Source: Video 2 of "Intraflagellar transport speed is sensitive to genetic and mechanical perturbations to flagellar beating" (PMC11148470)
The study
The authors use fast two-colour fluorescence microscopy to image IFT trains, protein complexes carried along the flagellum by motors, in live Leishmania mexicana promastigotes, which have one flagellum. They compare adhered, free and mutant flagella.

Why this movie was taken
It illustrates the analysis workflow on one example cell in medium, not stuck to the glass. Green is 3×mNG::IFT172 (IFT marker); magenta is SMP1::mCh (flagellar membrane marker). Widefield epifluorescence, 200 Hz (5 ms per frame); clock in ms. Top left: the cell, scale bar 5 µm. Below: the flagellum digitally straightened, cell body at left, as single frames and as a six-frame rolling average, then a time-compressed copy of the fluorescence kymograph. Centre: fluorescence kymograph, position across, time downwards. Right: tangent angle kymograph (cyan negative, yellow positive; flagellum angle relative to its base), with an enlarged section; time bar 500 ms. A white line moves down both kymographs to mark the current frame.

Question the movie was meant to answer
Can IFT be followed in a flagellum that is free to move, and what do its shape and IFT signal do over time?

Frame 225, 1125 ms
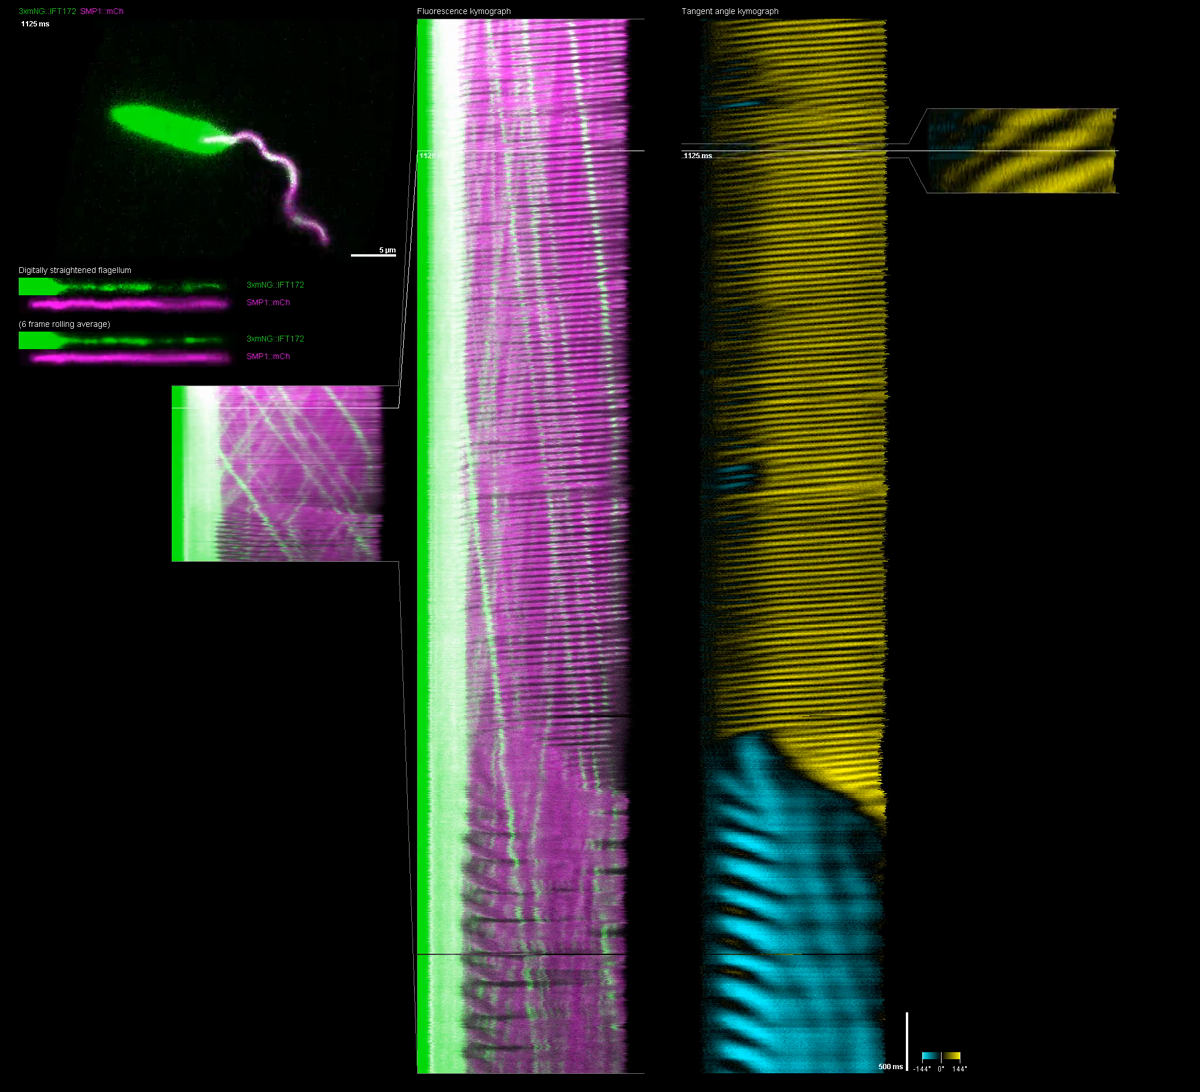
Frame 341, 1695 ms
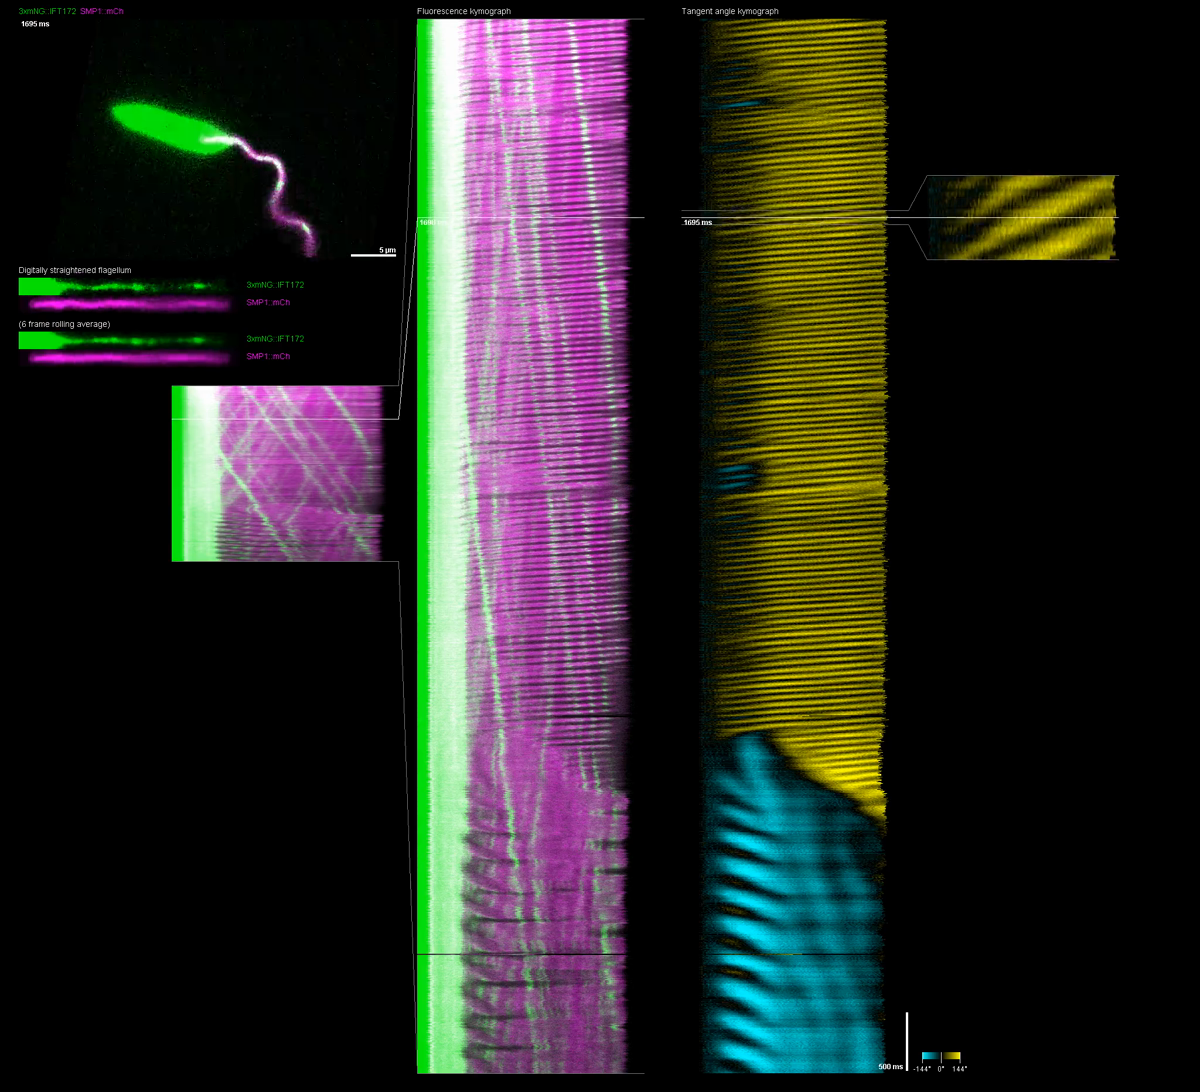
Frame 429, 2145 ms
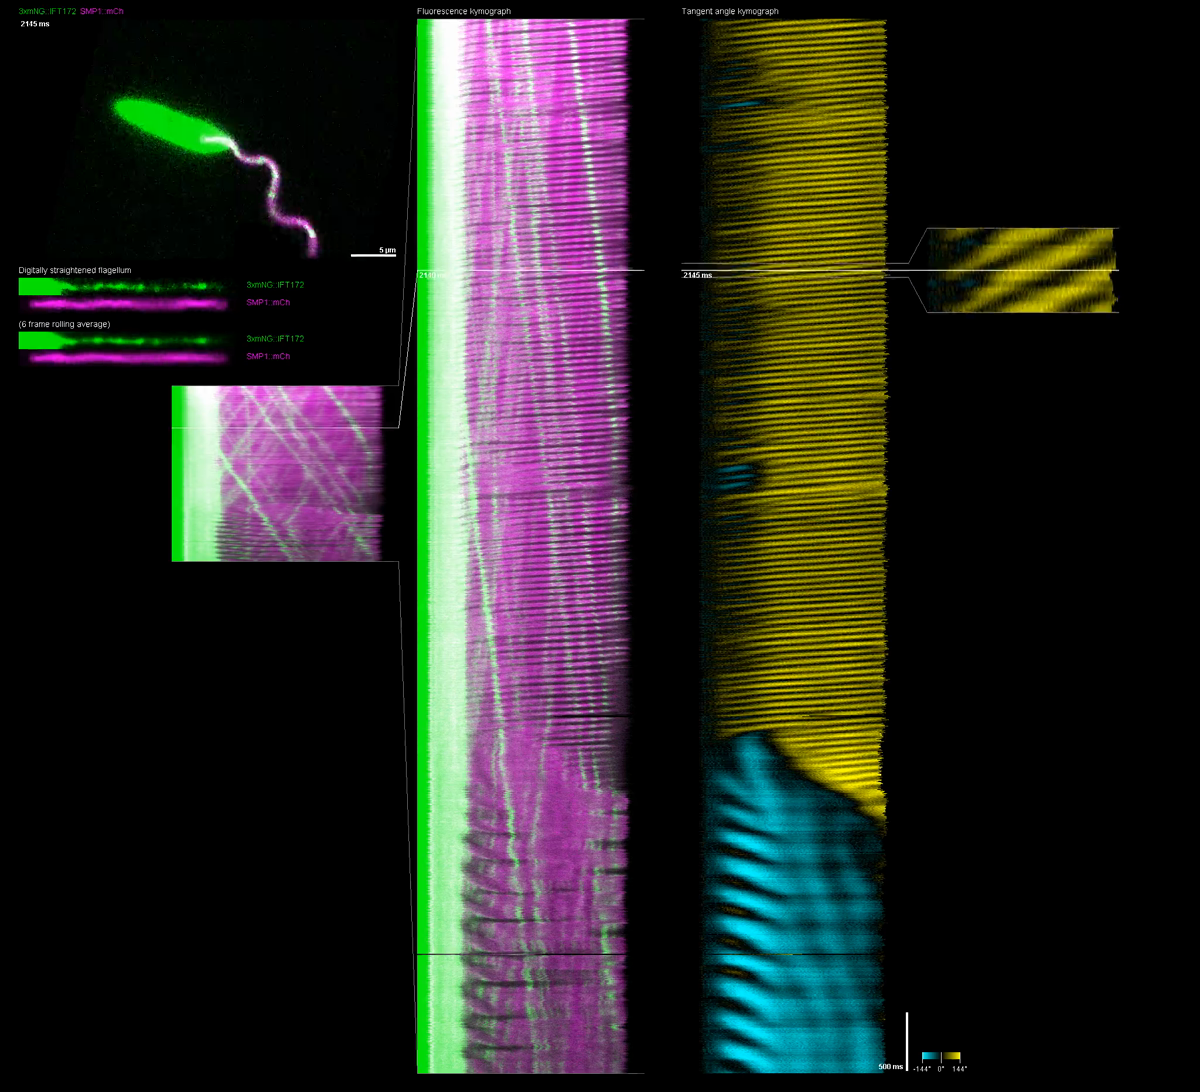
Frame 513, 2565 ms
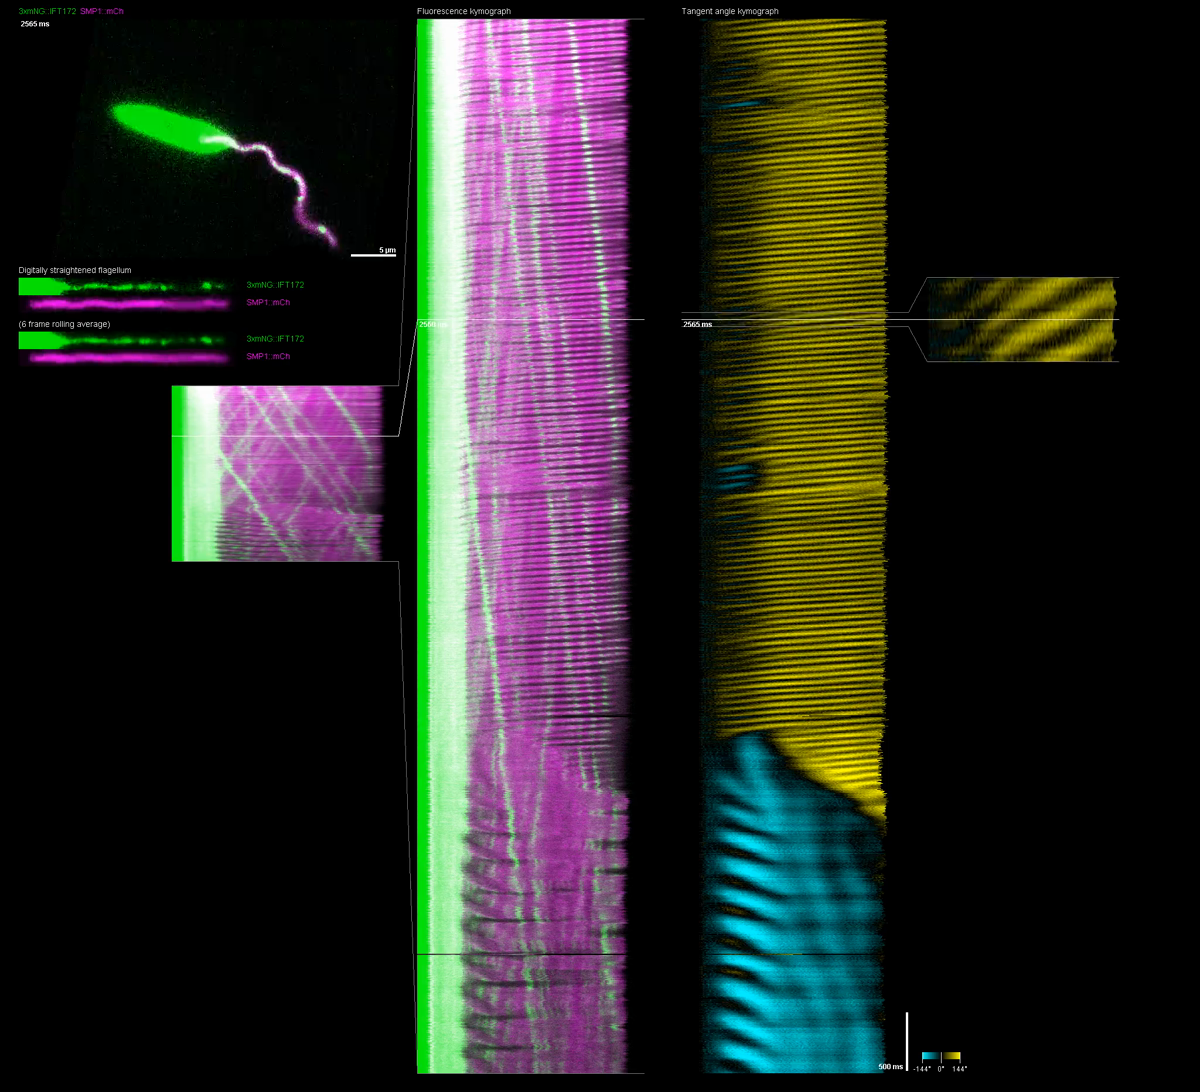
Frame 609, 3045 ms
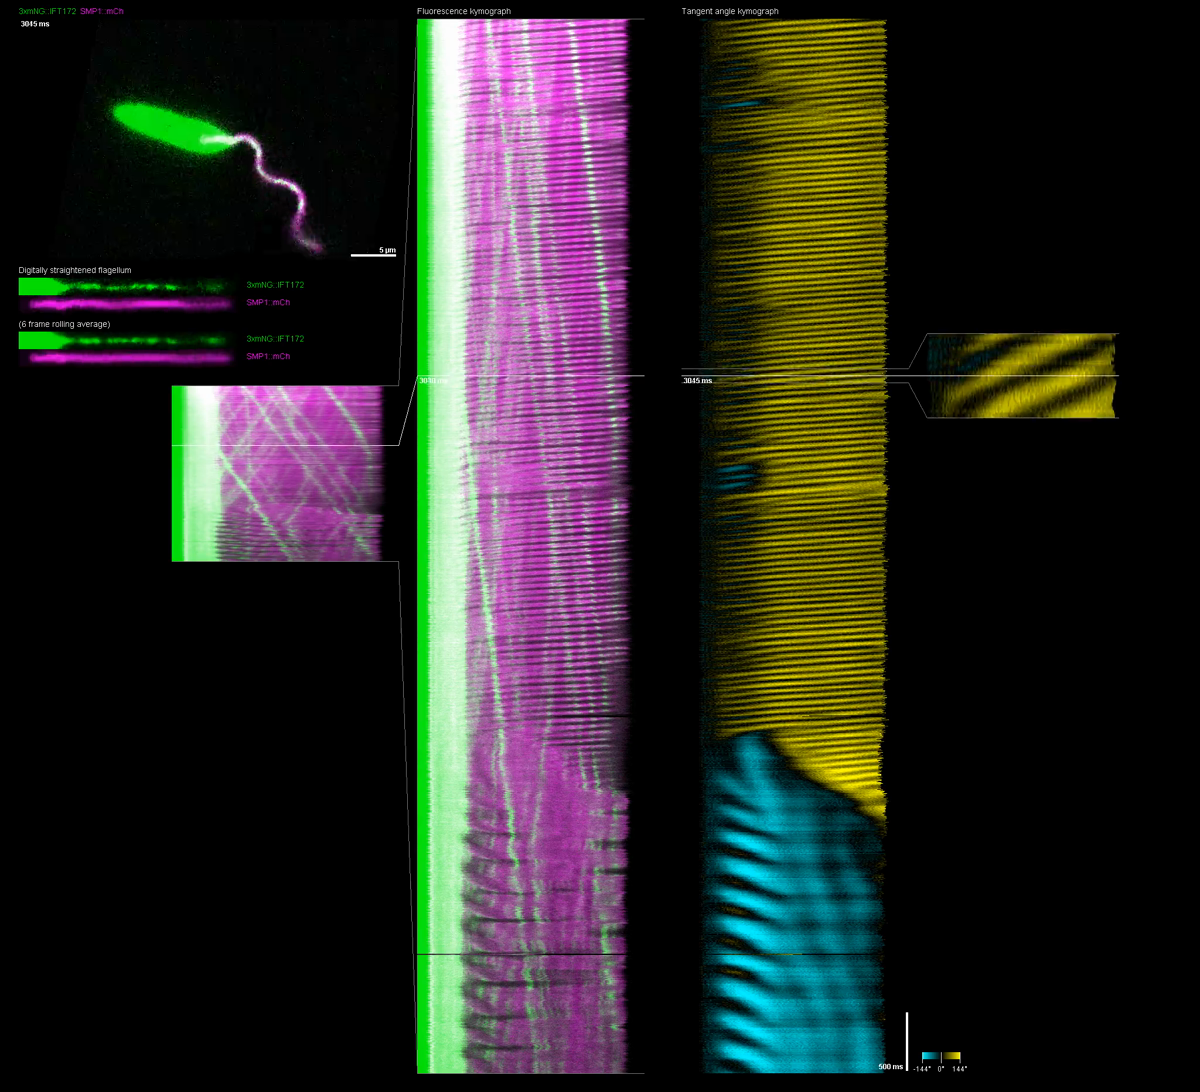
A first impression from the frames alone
Brief reverse basal bends look like aborted mode switches. Seen: twice before the switch, negative angles appear near the base, the proximal shaft arches up, and tip-to-base waves stop partway, then the beat recovers. The real switch at about 6.1 s begins at a similar place and with the same sign, but its negative band persists. Inference: the axoneme may be excitable, making subthreshold excursions and switching only when the basal bend lasts beyond some threshold. Excursions seem larger with time (one wave, several waves, then the switch), but three events cannot establish a trend. Cell roll or tracing of the projected shape could mimic them.

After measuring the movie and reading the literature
Brief basal bends before a beat change
In one Leishmania cell the base of the flagellum twice bent briefly towards the side it later took when it changed beat type, but these bends travelled like ordinary beats and recovered, so they are not shown to be failed attempts at the change.

The tests that would decide whether these bends are failed switches, many cells with events scored blind to later switching and a cAMP readout, cannot be run here; and of those that could, more went against that reading than for it.

A swimming Leishmania promastigote sends fast waves from flagellar tip to base and sometimes changes to a slow, lopsided base-to-tip beat. In this one cell the change comes at about 6.1 s. Twice before, the base bent the 'new' way and recovered. Both bends are real: the rebuilt tangent record and an independent trace agree, the mean basal angle (+30°) turns negative only then, for about 65 and 190 ms, and no other fluctuation before the switch comes close in either direction. The distal angle and traced length hold, so the whole cell did not simply roll; local twist is not excluded.

What favours a link to the switch is sign and place in 2 of 2 events, and the shape of the first (correlation 0.95 with the early switch; 95th percentile of other windows 0.83). Against it: the second, longer event does not pass that test (0.79), and all four negative waves run from tip to base like ordinary waves, whereas the switch starts about 5.5 µm out and spreads both ways. Neither event resembles the later asymmetric shape.

The waves do not, in general, stop. In the second event the fast basal beat is of ordinary size; the first is one large swing with waves lost around 8-10 µm. At the real switch the fast basal beat is still within the ordinary range in the first 60 ms and is below nearly all ordinary windows from 30 ms on. A 190 ms bend with a normal beat therefore speaks against a simple duration threshold, but only one event tests it; the other was too short. There is no build-up: the second event is longer but shallower, and two quiet seconds precede the switch. The one other usable movie shows nothing similar where tracing is good.

The source paper displays the record in Video 2; Fig. 3D, apparently the same cell, shows an uncommented weakening near the second event, and the text and Methods do not discuss it. The nearest paper opened describes the completed switch in stages, and briefly interrupted beats are an established scoring class. What remains new is small: the shape, sign and wave behaviour of two interruptions in one cell. Their cause is untested.

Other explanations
1. Incomplete start of the switch (0.35): for, same sign and place (2 of 2), shape in 1 of 2; against, the direction, shape and fast-beat results above.
2. Steering, contact, hydrodynamic disturbance or noise in mean bend that merely shares the sign (0.5): two random signs would both match in 1 of 4 cases. Because the symmetric-phase flagellum already carries a +60-70° distal bend, sign may also be biased. Body tilt shifts by about 5-10° in both events, as any basal bend could give. Contact is not measurable here.
3. Ordinary wave loss or phase slip (0.3, overlapping): slips occur around both events; briefly interrupted beats are a routine class.
4. Roll or foreshortening of the whole cell (0.04): distal angle, flagellum length and body length hold; local proximal twist is not excluded in 2D and the tip defocuses at times.
5. Tracing or display fault (0.02): independent trace agrees.
6. Duration threshold (0.12): event 2 lasted 190 ms with a normal fast beat, while the switch departs from baseline in windows from 30 ms on. Only 1 of 2 events tests this: event 1 lasted about 65 ms, too short to separate.

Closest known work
Nearest: PMC7595685 (opened; same lab). It reports completed switches: a tip-to-base wave stalls and reverses, the bend creeps tipward, distal waves continue but cannot pass; the asymmetric beat's static bend has a preferred polarity. Same: this movie's 6.1 s switch, and the sign and place of the excursions. Left as new: excursions that recover, with the fast beat surviving in 1 of 2; none found in the passages read, its figures were not viewable here.
PMC12637542 (opened; preprint): 80% of parental cells have 'continuous or briefly interrupted' tip-to-base beats; 5% switch within 0.5 s; PDE inhibition raises the asymmetric beat. Shape and sign of interruptions not resolved in passages read.
PMC11971395 (opened): same 'interrupted' class.
PMC5110981 (opened): cAMP causes reversible wave reversal in demembranated Leishmania.
PMC8238501 (opened): metacyclic run-and-tumble, beat reversal inferred from tracks.
PMC7616081 (search abstract only): noisy beating and recovery from forcing in Chlamydomonas.

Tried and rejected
Inset scale 4.2 px per frame: wrong, overlap favours 3.4-3.6; a check values not used. 'Waves blocked' as a general description: rejected for event 2. 'Fast beat stops at once at the switch' (my first report): narrowed, since the first 60 ms is at percentile 8.3; the 10-30 Hz filtered amplitude blurs timing. 'Fast beat persists through the events': narrowed to 1 of 2, as event 1 is a single swing with wave loss at 8-10 µm. 'Aborted switch': direction of travel and event 2's shape went against it. Ramp before the switch: not found. Net lost-cycle counts from Hilbert phase: unreliable at low amplitude. Video 3 dips: tracing failures.

